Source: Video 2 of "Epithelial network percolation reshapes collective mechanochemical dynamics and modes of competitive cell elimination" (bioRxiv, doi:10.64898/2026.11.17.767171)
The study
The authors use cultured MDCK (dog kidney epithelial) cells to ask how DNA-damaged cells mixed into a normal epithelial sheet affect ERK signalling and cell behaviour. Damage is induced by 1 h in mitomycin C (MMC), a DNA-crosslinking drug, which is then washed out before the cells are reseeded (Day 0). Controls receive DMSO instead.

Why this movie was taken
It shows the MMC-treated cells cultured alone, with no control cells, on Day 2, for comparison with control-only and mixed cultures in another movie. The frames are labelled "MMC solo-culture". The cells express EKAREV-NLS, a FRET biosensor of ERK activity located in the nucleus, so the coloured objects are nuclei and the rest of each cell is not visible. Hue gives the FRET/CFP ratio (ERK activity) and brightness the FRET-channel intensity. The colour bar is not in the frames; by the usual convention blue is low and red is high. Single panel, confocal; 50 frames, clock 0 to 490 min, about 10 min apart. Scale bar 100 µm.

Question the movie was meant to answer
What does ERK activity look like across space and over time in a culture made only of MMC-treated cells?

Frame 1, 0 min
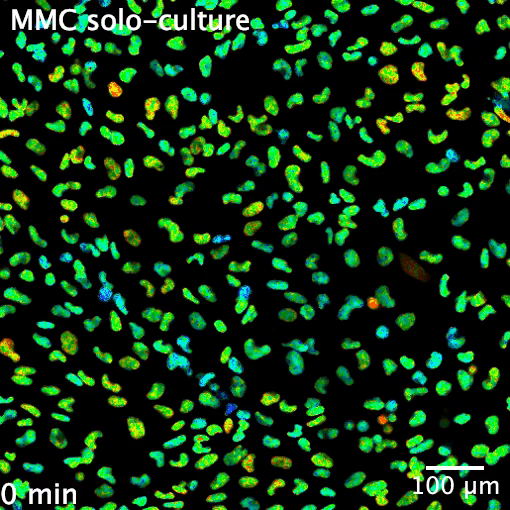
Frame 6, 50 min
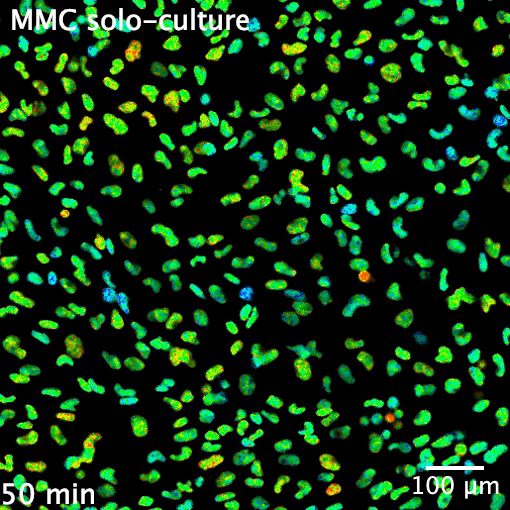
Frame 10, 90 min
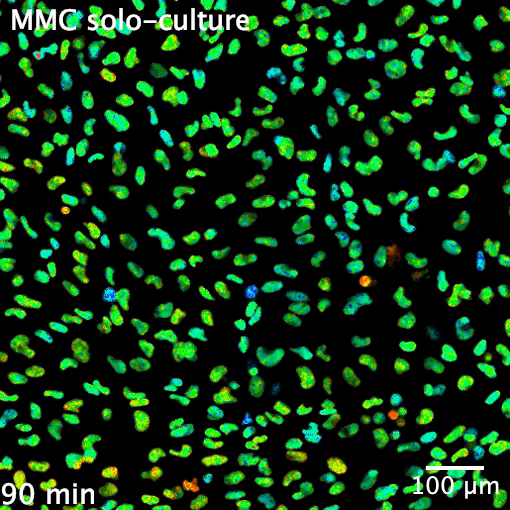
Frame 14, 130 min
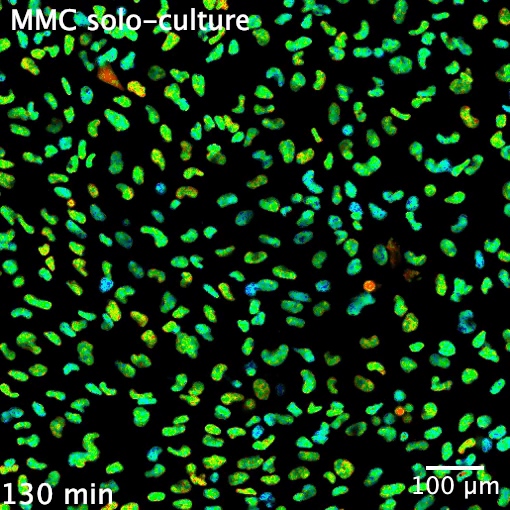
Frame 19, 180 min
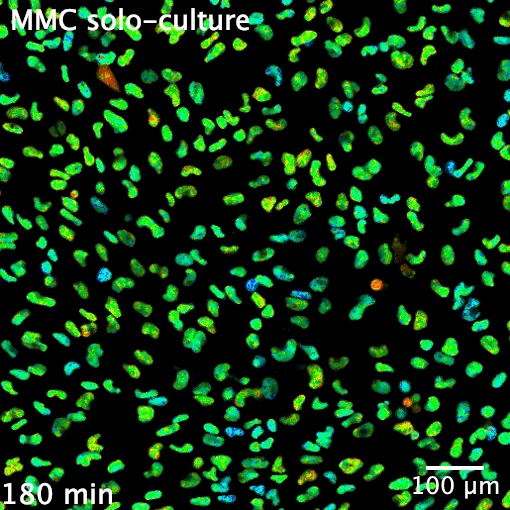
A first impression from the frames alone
Failed-mitosis-like cells follow a high-low-high sensor sequence, with a delayed second rise. Seen: in the upper-left and upper-centre cells, the nuclear ratio rises, the sensor fills a flat cell for over an hour at high ratio, and the ratio then falls. The right-of-centre cell is already spread at the start and follows the later part. In all three, low-ratio remains then jump to a very high ratio within about 10 min, roughly 30-70 min after the fall (by 70, 280 and 440 min). The right-of-centre remains later drop low again by 210 min. Known: EKAREV also responds to CDK1. Inference: mitotic slippage explains the first high and the fall but not the second rise. That rise could be renewed CDK1 in a cell that slipped, ERK or stress-kinase activity in micronuclei, or a sensor change at death. Low signal alone does not force a high ratio, because the same dim cells also pass through a low-ratio phase.

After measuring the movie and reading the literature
Failing damaged cells light up twice
In a sheet of DNA-damaged kidney cells, three of three traced failing cells lost a high kinase-sensor signal and, 50 to 70 minutes after that fall began, their remains jumped back to a similarly high signal in a single 10-minute step; the cause is untested.

A cell with unrepaired DNA crosslinks may enter mitosis and leave it without dividing. Whether that happens here is untested: the movie has no chromatin, envelope, cyclin or caspase marker and no inhibitor. The only control available points the other way, since diffuse, possibly mitotic normal cells in Video 3 mostly keep the population hue; one was yellow, none orange. Their identity is unproven and that movie is rendered differently.

What is seen is firm. In three of three traced cells, low-ratio remains jump to a very high ratio within one 10 min interval: hue 168 to 43, 161 to 34 and 163 to 48. In two of the three the preceding high phase is seen from an unspread nucleus; the third is already spread at the start. A clear nuclear rise before spreading is seen in only one, because cell 2's nucleus was already fluctuating. Separate bodies of one cell rise together: three of three within 20 min in cell 1 and two of two within 10 min in cell 3, while neighbours do not change. Such drops are rare, 4 of 9,256 links beyond 100 degrees, and cell 1 reads both high and low when dim.

The second rise starts 50, 70 and 50 min after the fall begins. The delay is 40 min in each from the first clearly low frame, but that agreement depends on a threshold chosen afterwards. Fates differ. Cell 1 stays high about two hours, loses containment again, falls and fragments. Cell 2 becomes a small round body whose ratio decays over about 90 min and which persists. Cell 3 stays high to the end. A fourth failing-looking cell did not show the sequence.

For the first phase I favour abortive mitosis (about 60%); envelope rupture is the main rival, because the cells are angular rather than round. For the second I favour renewed ERK or stress-kinase activity (about 40%), as Erk returns 5-45 min after normal mitosis in zebrafish. A sensor change at death (30%) and renewed CDK1 (15%, resting mainly on cell 1) remain.

The source paper describes this culture as uniformly low and surviving and traces no failing cell. Repeats could not be tested, as other movies mask MMC cells or are too coarse. What is left as new is an abrupt, near-maximal second rise in three cells of one movie; literature searches covered mostly abstracts.

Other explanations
1. Sensor or compartment change during death (about 30% for the second rise). For: round, probably dead bodies stay orange for many frames; cell 1 ends in fragments; cell 3's bodies are ragged. Against: cell 2's body and cell 1's remains return to low; FRET and inferred CFP move oppositely in cell 1.
2. Renewed CDK1 with a second mitosis-like entry (about 15%). For: cell 1 (1 of 3) repeats rise, spread, fall, fragments. Against: cells 2 and 3 show no second spread; about 40 min is very short; Video 3 candidates at hue 139-166 (population median 157-160), one at 78 then 122.
3. First phase is nuclear-envelope rupture or early death, not mitosis (about 35% for the first phase). For: angular cells, no chromosome shadow, Video 3 control. Against: cell 3's nuclear rise before spread; regathering with sensor low.
4. Bodies belong to a neighbour (about 5%). Continuity in position; cell 2 moves a few pixels.
5. Display, background or focus artefact (under 3%): neighbours unchanged.
The remaining 7-10% for the second rise is unassigned.

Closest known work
Nearest opened: PMC7615346 (passages). Erk is erased 2-3 min before division and returns 5-45 min after it in zebrafish; Cdk1 can influence ERK reporters, and a modified EKAREV removes it. Same: low around mitosis exit, then return. Different: KTR, normal divisions, no failed cells. Left as new: an abrupt near-maximal second rise in the remains of 3 damaged cells.
PMC6387119 (opened by keyword): ERK biosensor review; no passage on CDK1 or mitosis returned.
Abstract only: PMC7098889 (mitotic slippage mechanism), PMC5418196 (residual Cdk after damage), PMC7564076 (PLK1/CDK1 in checkpoint recovery). None describes a second sensor rise after slippage.

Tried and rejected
Rejected: dim-signal bias, repeated frames, global or neighbour-wide change, contamination of cell 3 by its pale neighbour, ordinary fluctuation (4 of 9,256 links exceed -100, and of the listed drops only two others end below 50, both from hue 120). Not counted: possible fourth cell near (217,282), frames 38-50, orange nucleus with a dim orange body but no clean low and second rise; this is a failing-looking cell that does not show the sequence. Automated orange-object list fragmented the cells, so traces use manual regions. A common 40 min delay is not claimed, because it depends on the threshold.

